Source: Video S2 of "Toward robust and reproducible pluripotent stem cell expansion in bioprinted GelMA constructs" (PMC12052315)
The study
The authors bioprint single human induced pluripotent stem cells (hiPSCs) in gelatin methacryloyl (GelMA) gels, let them multiply inside the printed construct, then differentiate them in place. They compare GelMA types and early media treatments, including the ROCK inhibitor Y-27632 and the cloning supplement CloneR2.

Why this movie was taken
To examine a more complex printed tissue, the human chambered muscle pump (hChaMP), after early CloneR2 treatment. The cells were expanded for 9 days, then put through a cardiac differentiation protocol, with rocking culture at 3 rpm; filming was on day 43 of differentiation. A companion movie shows a Y-27632-treated hChaMP. This is a single-panel colour view from a microscope camera (ZEISS Axiocam 208), apparently transmitted light, with no fluorescent marker described. It shows one region of the tissue: dark, dense construct below, bright background above. Scale bar 200 µm. 34 frames; the frame interval is not given and no clock is printed.

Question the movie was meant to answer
Does the tissue move during the recording, and if so, where, how much and with what timing?

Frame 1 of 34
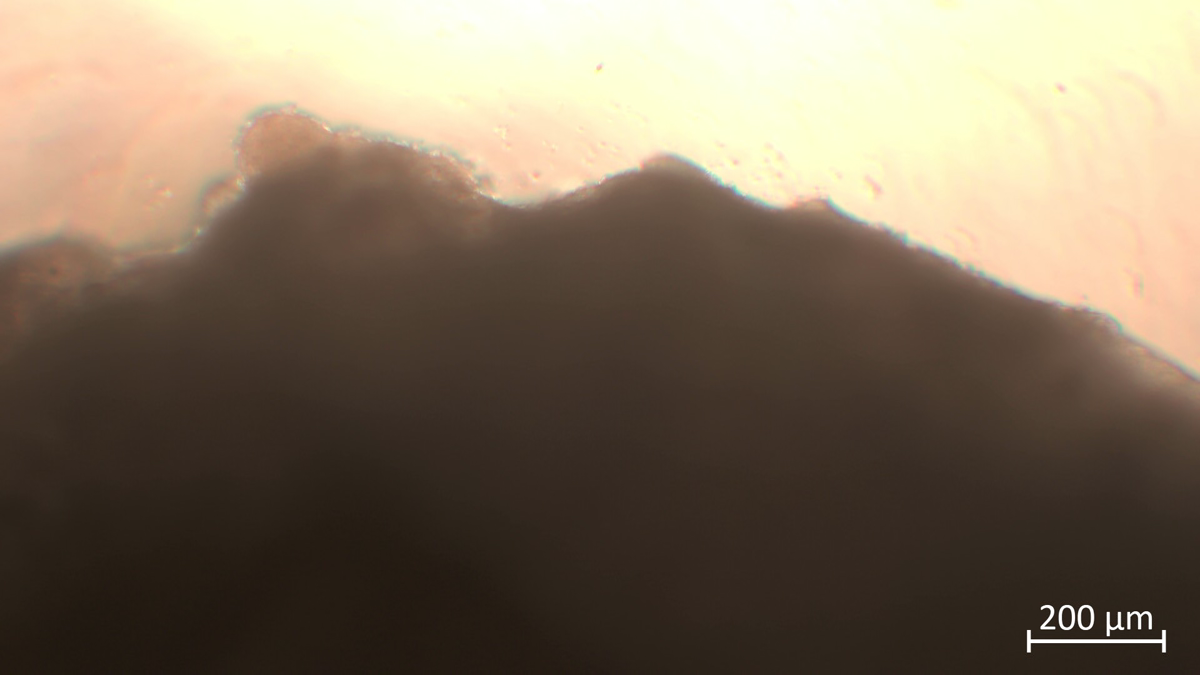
This is the margin of a printed human heart-muscle construct, in which stem cells were expanded inside GelMA and then converted in place toward cardiac cells. Single hiPSCs survive printing poorly in general; CloneR2 is meant to carry them through, so that they fill the gel before Wnt-type signals (typical of such protocols) push them through mesoderm to cardiomyocytes. In working cardiac tissue, pacemaker-like cells depolarise spontaneously, gap junctions pass the action potential on, calcium entry triggers further release from the sarcoplasmic reticulum, and sarcomeres shorten. Attached cells and matrix are then pulled along and recoil as calcium is cleared. The movie asks whether enough connected muscle formed here to displace the tissue edge, and whether it does so rhythmically.

At this moment the tissue is thick and cohesive: it blocks nearly all transmitted light, probably through dense cells and matrix, so individual cells and any striations are hidden. Its border is lobed, with a thinner, translucent bud roughly 130 µm across and a smoother flank beyond the central peak, suggesting uneven outgrowth or remodelling. Opacity identifies neither cardiomyocytes nor their viability, and one frame cannot show whether the tissue is relaxed, contracted or quiescent. The buds and small notches along the margin will serve as landmarks for contraction.

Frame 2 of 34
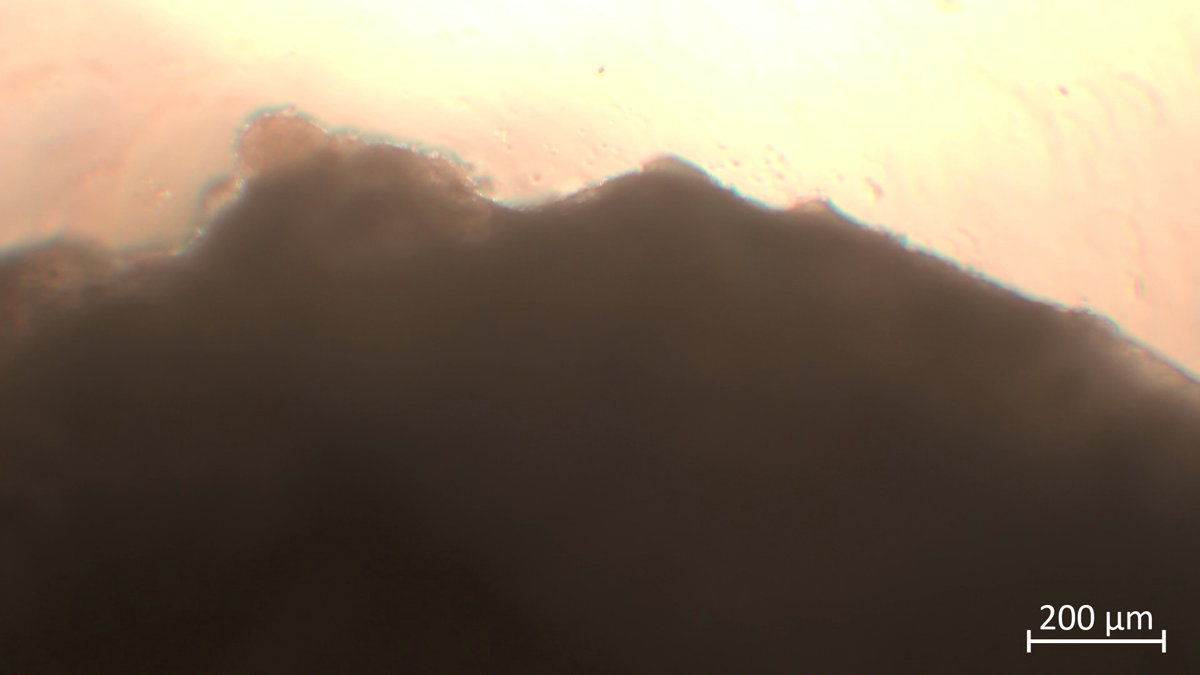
The heart tissue sinks inward by about 2-3 µm along its whole margin, a small pull that muscle could cause but that is not yet recognisable as a beat. Specks in the surrounding medium sink with it by 3-4 µm, so movement of the dish, the stage or the medium explains the inward part equally well. Sideways the match is poorer: the bud slips about 2 µm away from the central peak, widening their gap by roughly 3 µm, while far specks slide the other way, toward the flank.

A local twitch should pull neighbouring landmarks together or apart, because shortening cardiomyocytes drag on cells and matrix that are anchored elsewhere. Between the central peak and the small bump on the flank beyond it the change is only about 1 µm, so such strain is at most hinted at. The tissue could be starting a stroke, or contracting outside this region. With no known frame interval, one step cannot separate these possibilities, nor show that the tissue is non-contractile.

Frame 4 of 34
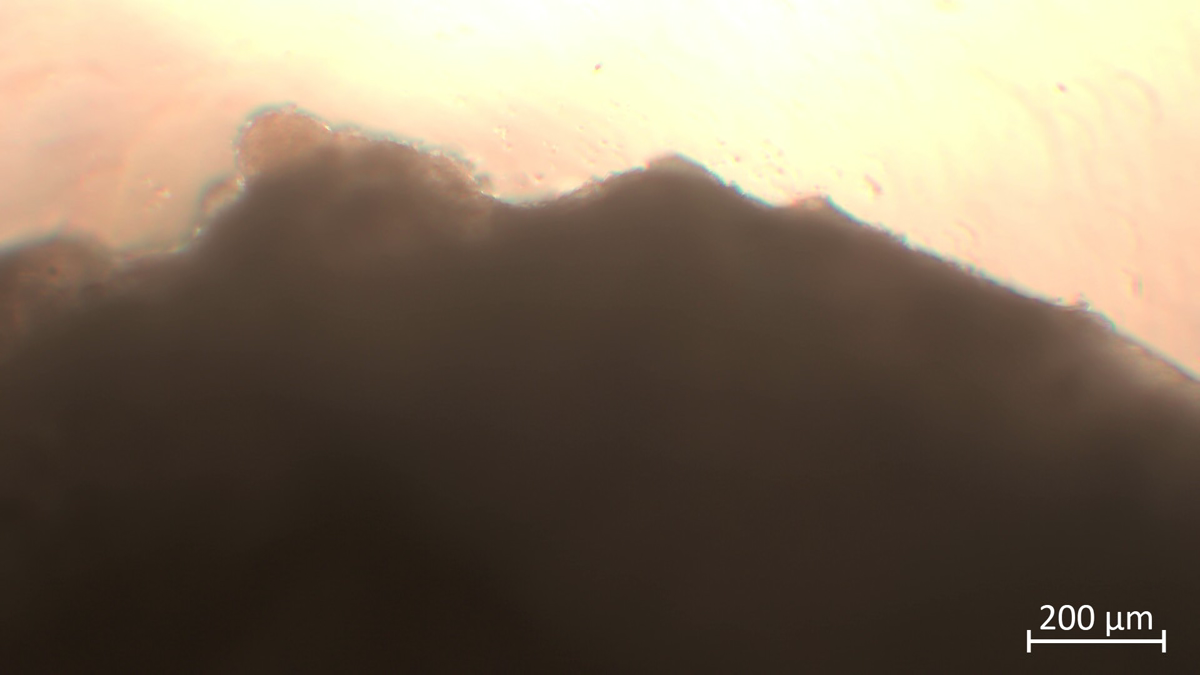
The heart tissue shortens locally: the central peak and the small flank bump, roughly 220 µm apart, draw together by about 7 µm, some 3% of their spacing. Most of this comes in the first step, when the bump slides 5-6 µm toward the peak; in the second step both slide toward the flank, the peak slightly farther. A moving dish would carry both landmarks equally, so their convergence is what shortening cardiomyocytes should do when they pull on cells and matrix. Specks just outside the notch between them rise away from the tissue by about 8 µm, as if medium were pushed out of the closing notch.

In the second step the whole margin also lifts by 2-3 µm, and far specks rise by 3-5 µm. That part is shared and could come from medium stirred by muscle elsewhere or from dish movement. Nothing here reports calcium or electrical activity, so cardiac shortening is inferred from the strain. If it is a beat, the notch should open again as the tissue relaxes.

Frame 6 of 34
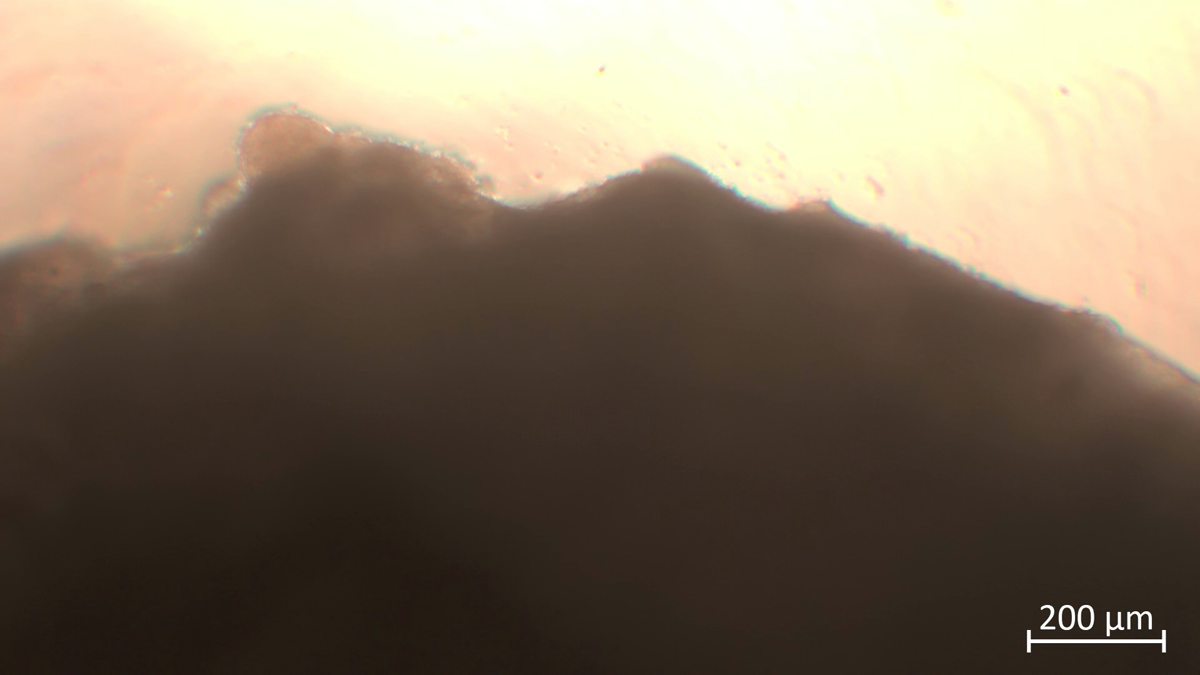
The shortened stretch of heart tissue relaxes: the central peak and flank bump move apart by about 8 µm and regain their resting spacing, 3 µm of it in the first step and the rest in the second. The peak slides back toward the bud, the bump toward the flank, and the specks outside the notch sink back by about 6 µm. Elastic recoil of stretched matrix as cardiomyocytes clear their calcium would do this, so the recoil expected after a beat is present.

During the second step the whole margin also settles inward by about 2-4 µm, four steps after the first such sinking. Far specks drop by 3-5 µm too, so this component is shared. It arrives while the notch is opening, which makes it a different movement from the local shortening: muscle elsewhere may tug the whole construct and stir the medium, or the dish may move. One shortening with full recovery makes beating likely here; a repeat would show whether it is paced.

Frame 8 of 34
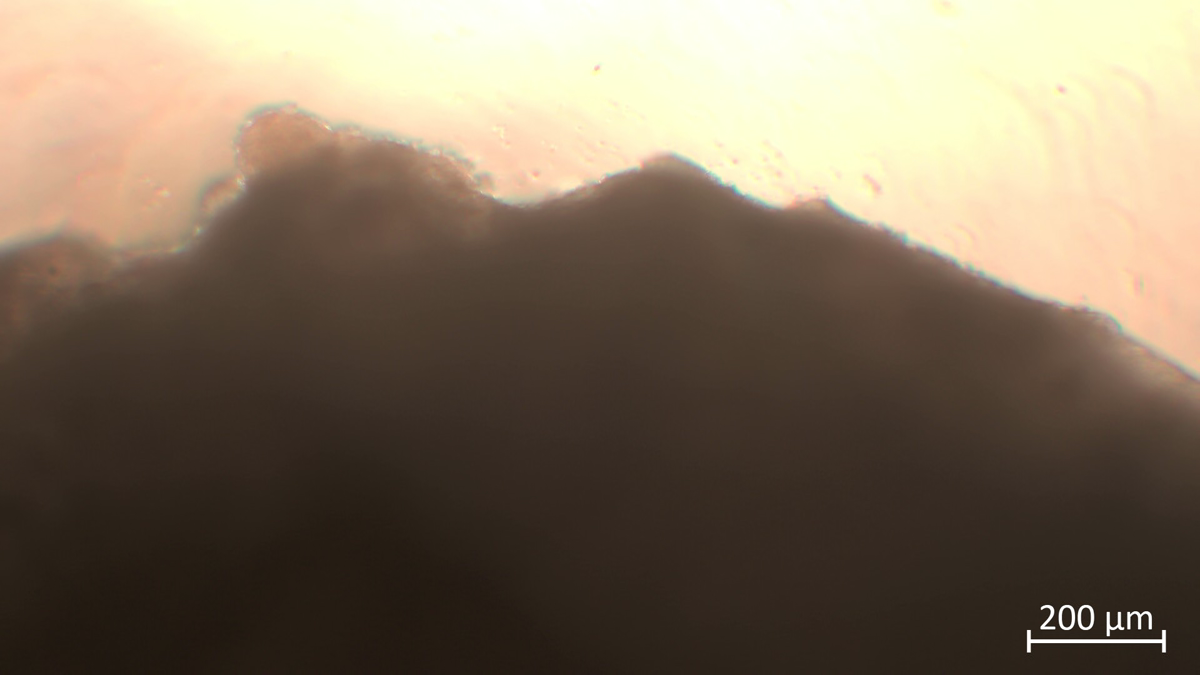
The heart tissue swings sideways without repeating its local shortening. In the first step the margin slides toward the bud end, the bud by almost 6 µm and the central peak and flank bump by about 3.5 µm, while far specks move 2 µm or less. In the second step the tissue springs back toward the flank, by about 4 µm at the bud and less elsewhere, and lifts by about 2 µm. Far specks lift as well but slide 4-5 µm the opposite way, toward the bud end.

Dish movement alone would not send tissue and medium in opposite directions. Muscle in the opaque interior, or outside this view, is probably pulling the construct and letting it recoil, and the soft bud, moving most, stretches a little away from the peak and returns. The peak and bump keep their resting distance throughout, so cardiomyocytes between them stay relaxed in this cycle although the whole construct still moves. This stretch may therefore not answer every stroke.

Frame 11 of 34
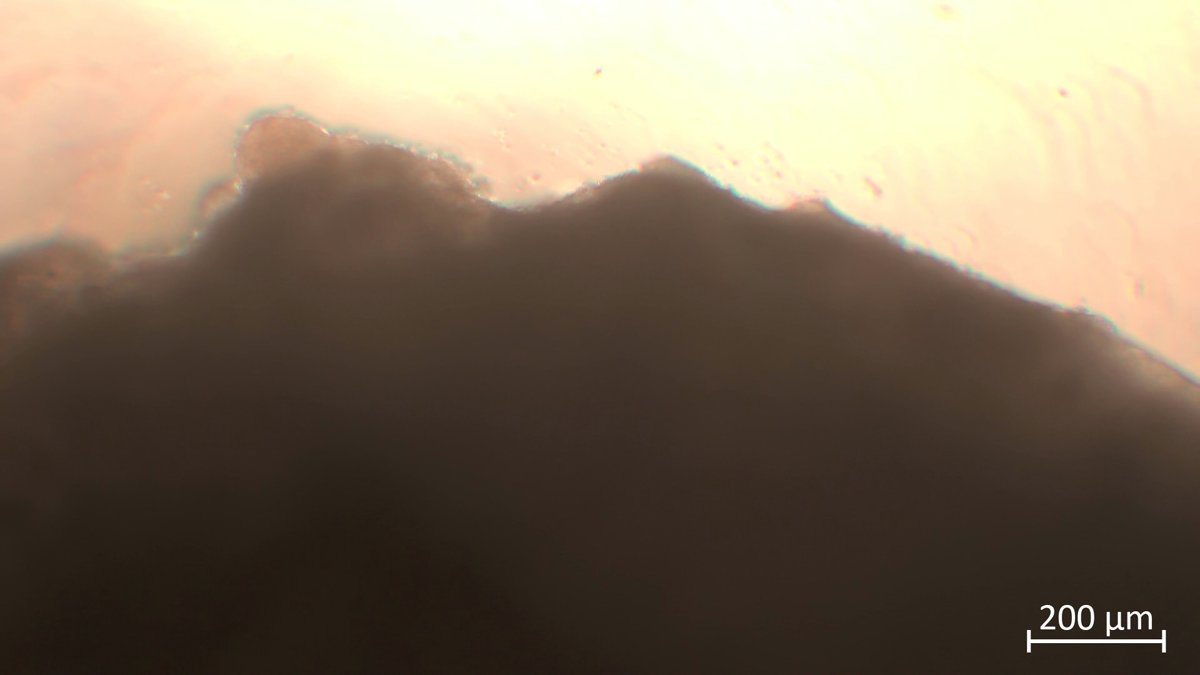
The heart tissue settles inward for the third time. Its margin is still in the first step, sinks by 1-2 µm in the second and by a further 2-3 µm in the third. Specks in the medium sink along with it, by about 3-5 µm in the last step, so the inward part is again shared. Sideways they differ: the bud, flank bump and margin beyond slip 2-3 µm toward the bud end while far specks slide 2-5 µm toward the flank.

The three settlings come four and five steps apart, which suggests a recurring driver. Spontaneously firing cells could pace muscle that tugs the construct inward and stirs the medium, though periodic dish movement would add a shared shift as well. The central peak and flank bump come about 1-2 µm closer in the last step, which is near the measurement limit but could be the start of another local shortening. If so, the notch between them should now close by several micrometres, as it did after the first settling.

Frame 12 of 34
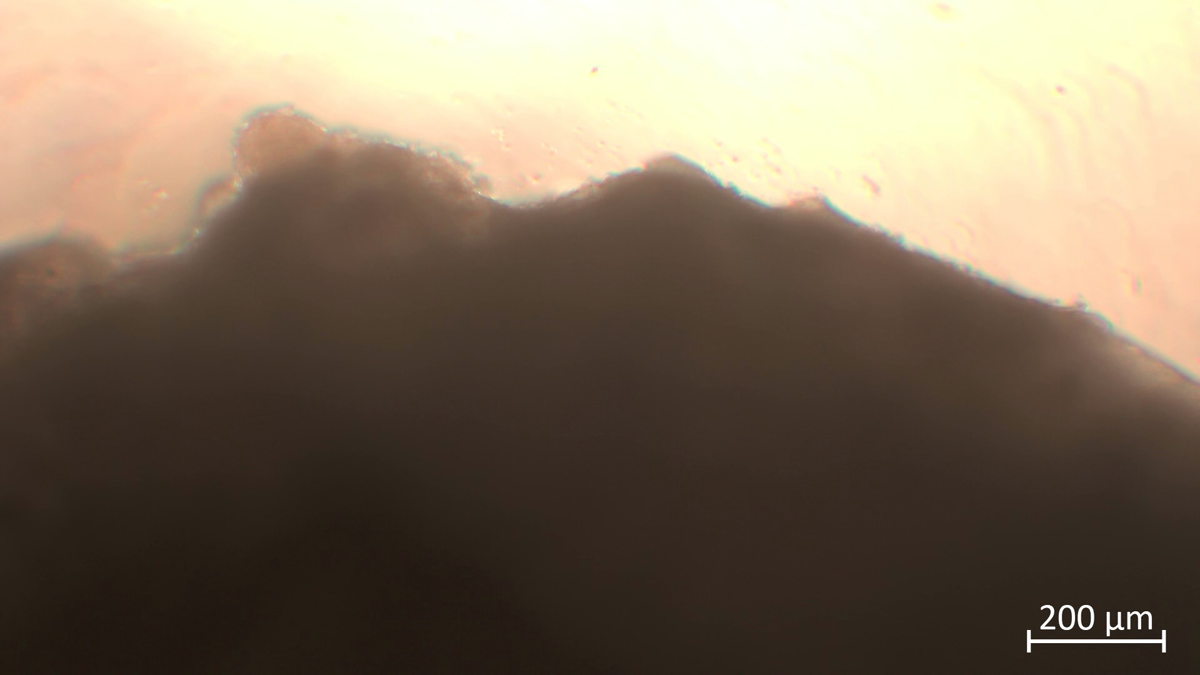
The heart tissue shortens locally a second time, just as the margin lifts after its settling. The central peak slides about 4 µm toward the flank while the flank bump moves 2-3 µm the other way and the margin beyond it about 5 µm, so peak and bump draw together by another 6 µm, to about 8 µm less than at rest. Specks outside the notch are pushed outward by about 7 µm, more than the margin itself.

The first shortening appeared at frame 3, so nine steps separate them, and each followed a settling by one step. Paced cardiomyocytes shortening between the two landmarks would explain both the convergence and its timing. The stretch between bud and peak lengthens by about 5 µm meanwhile, as passive or weaker tissue beside contracting muscle would.

The margin also lifts by 2-4 µm, and far specks rise by 2-5 µm and slide toward the bud end. That shared component could be stirred medium or dish movement, but neither would bring peak and bump together.

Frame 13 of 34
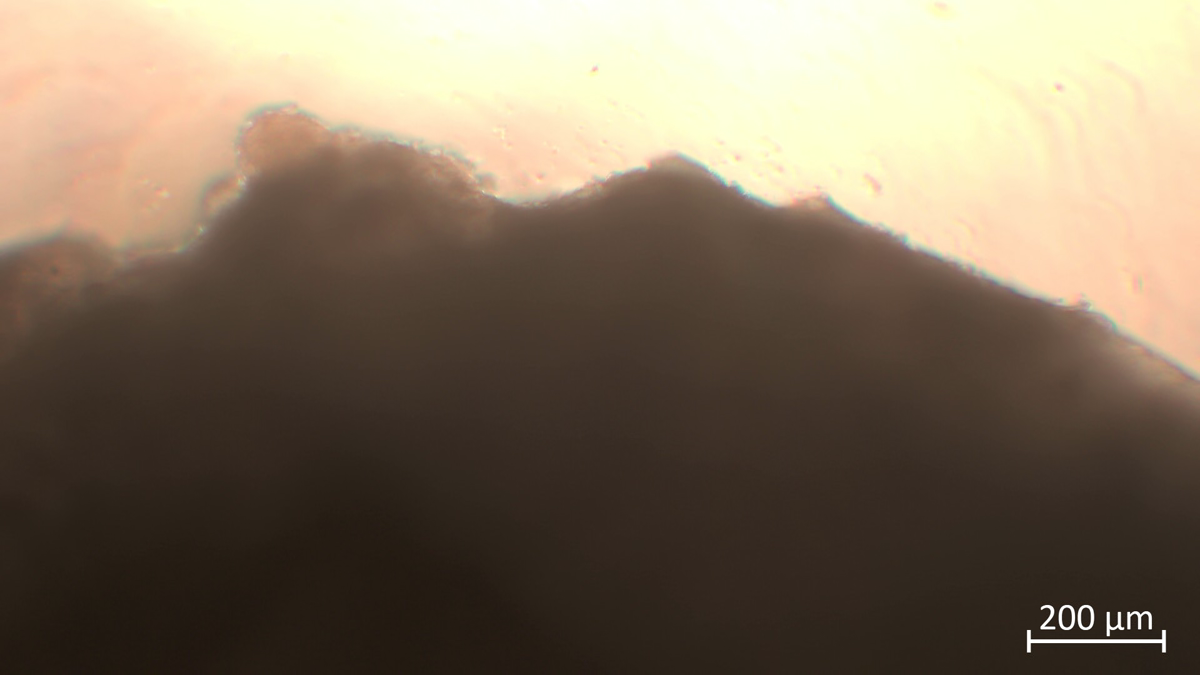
The heart tissue stays shortened while it slides as a unit. The central peak and flank bump keep a gap about 8-9 µm below rest, and the whole margin from bud to flank moves away from the bud end by 4-5 µm, with an outward lift of only 1-2 µm. Cardiomyocytes between the landmarks have probably not yet relaxed, since recoil would have carried peak and bump apart.

Specks near the edge follow the slide by 2-3 µm, whereas far specks stay or slip about 2 µm toward the bud end. A sideways pull that fades from tissue to nearby medium is what tissue dragging on fluid should produce, and dish movement would not give it. The slide reverses the drift toward the bud end seen during the settling, so it may be elastic return of the construct, or active pull from muscle farther along the flank. The bud and peak travel about equally, so the bud is not being singled out here.

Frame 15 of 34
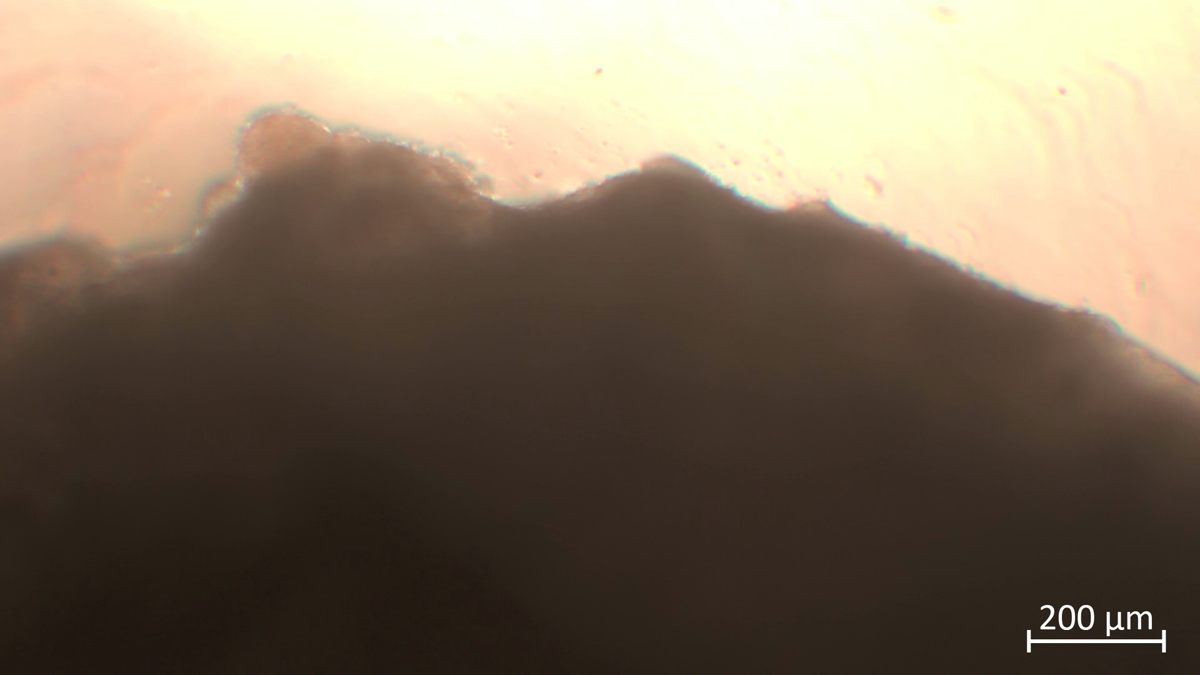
The heart tissue relaxes again. The central peak slides about 7-8 µm back toward the bud, most of it in the second step, while the flank bump and the margin beyond it move the other way by about 1 and 4 µm. Their gap widens by 9 µm to its resting value, and specks outside the notch sink back by about 7 µm. This second complete cycle of shortening and recovery, in the same place and by the same amount, is strong evidence that a patch of cardiomyocytes between peak and bump contracts and lets the matrix recoil.

In the second step the margin also settles inward for the fourth time, by about 2-5 µm, least at the bud, and far specks sink by 3-6 µm. The settlings are four, five and four steps apart. This one coincides with the release, as the one at frame 6 did, so each local contraction seems to occupy one interval between settlings. The shared settling may have a source outside this patch, in muscle elsewhere or in the dish.

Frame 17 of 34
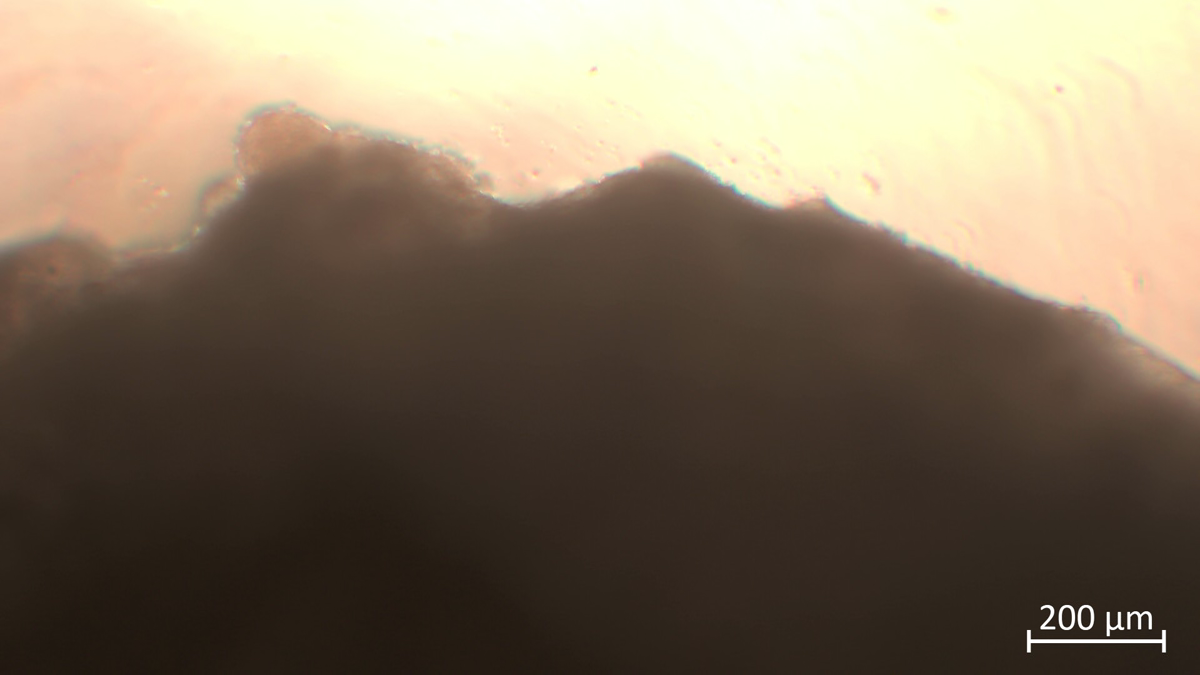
The heart tissue rebounds outward after its fourth settling while the patch between the central peak and flank bump stays relaxed, its spacing steady within about 1 µm. The margin first slides about 3 µm toward the bud end and then, in the second step, lifts by about 1-2 µm and slips back 1-3 µm toward the flank. Far specks lag: they hardly move sideways at the outset, then slide 4-5 µm toward the bud end just as the tissue returns.

That lag argues against a dish carrying everything together and suits medium set in motion by the construct. After the settling at frame 6 the tissue made the same swing without local shortening, whereas the settlings at frames 2 and 11 were each followed by a closing notch. Muscle elsewhere may be driving the whole construct at every stroke while this patch responds to every second one. Partial conduction block or slow recovery of calcium handling could cause that, but both are guesses without an electrical or calcium record.

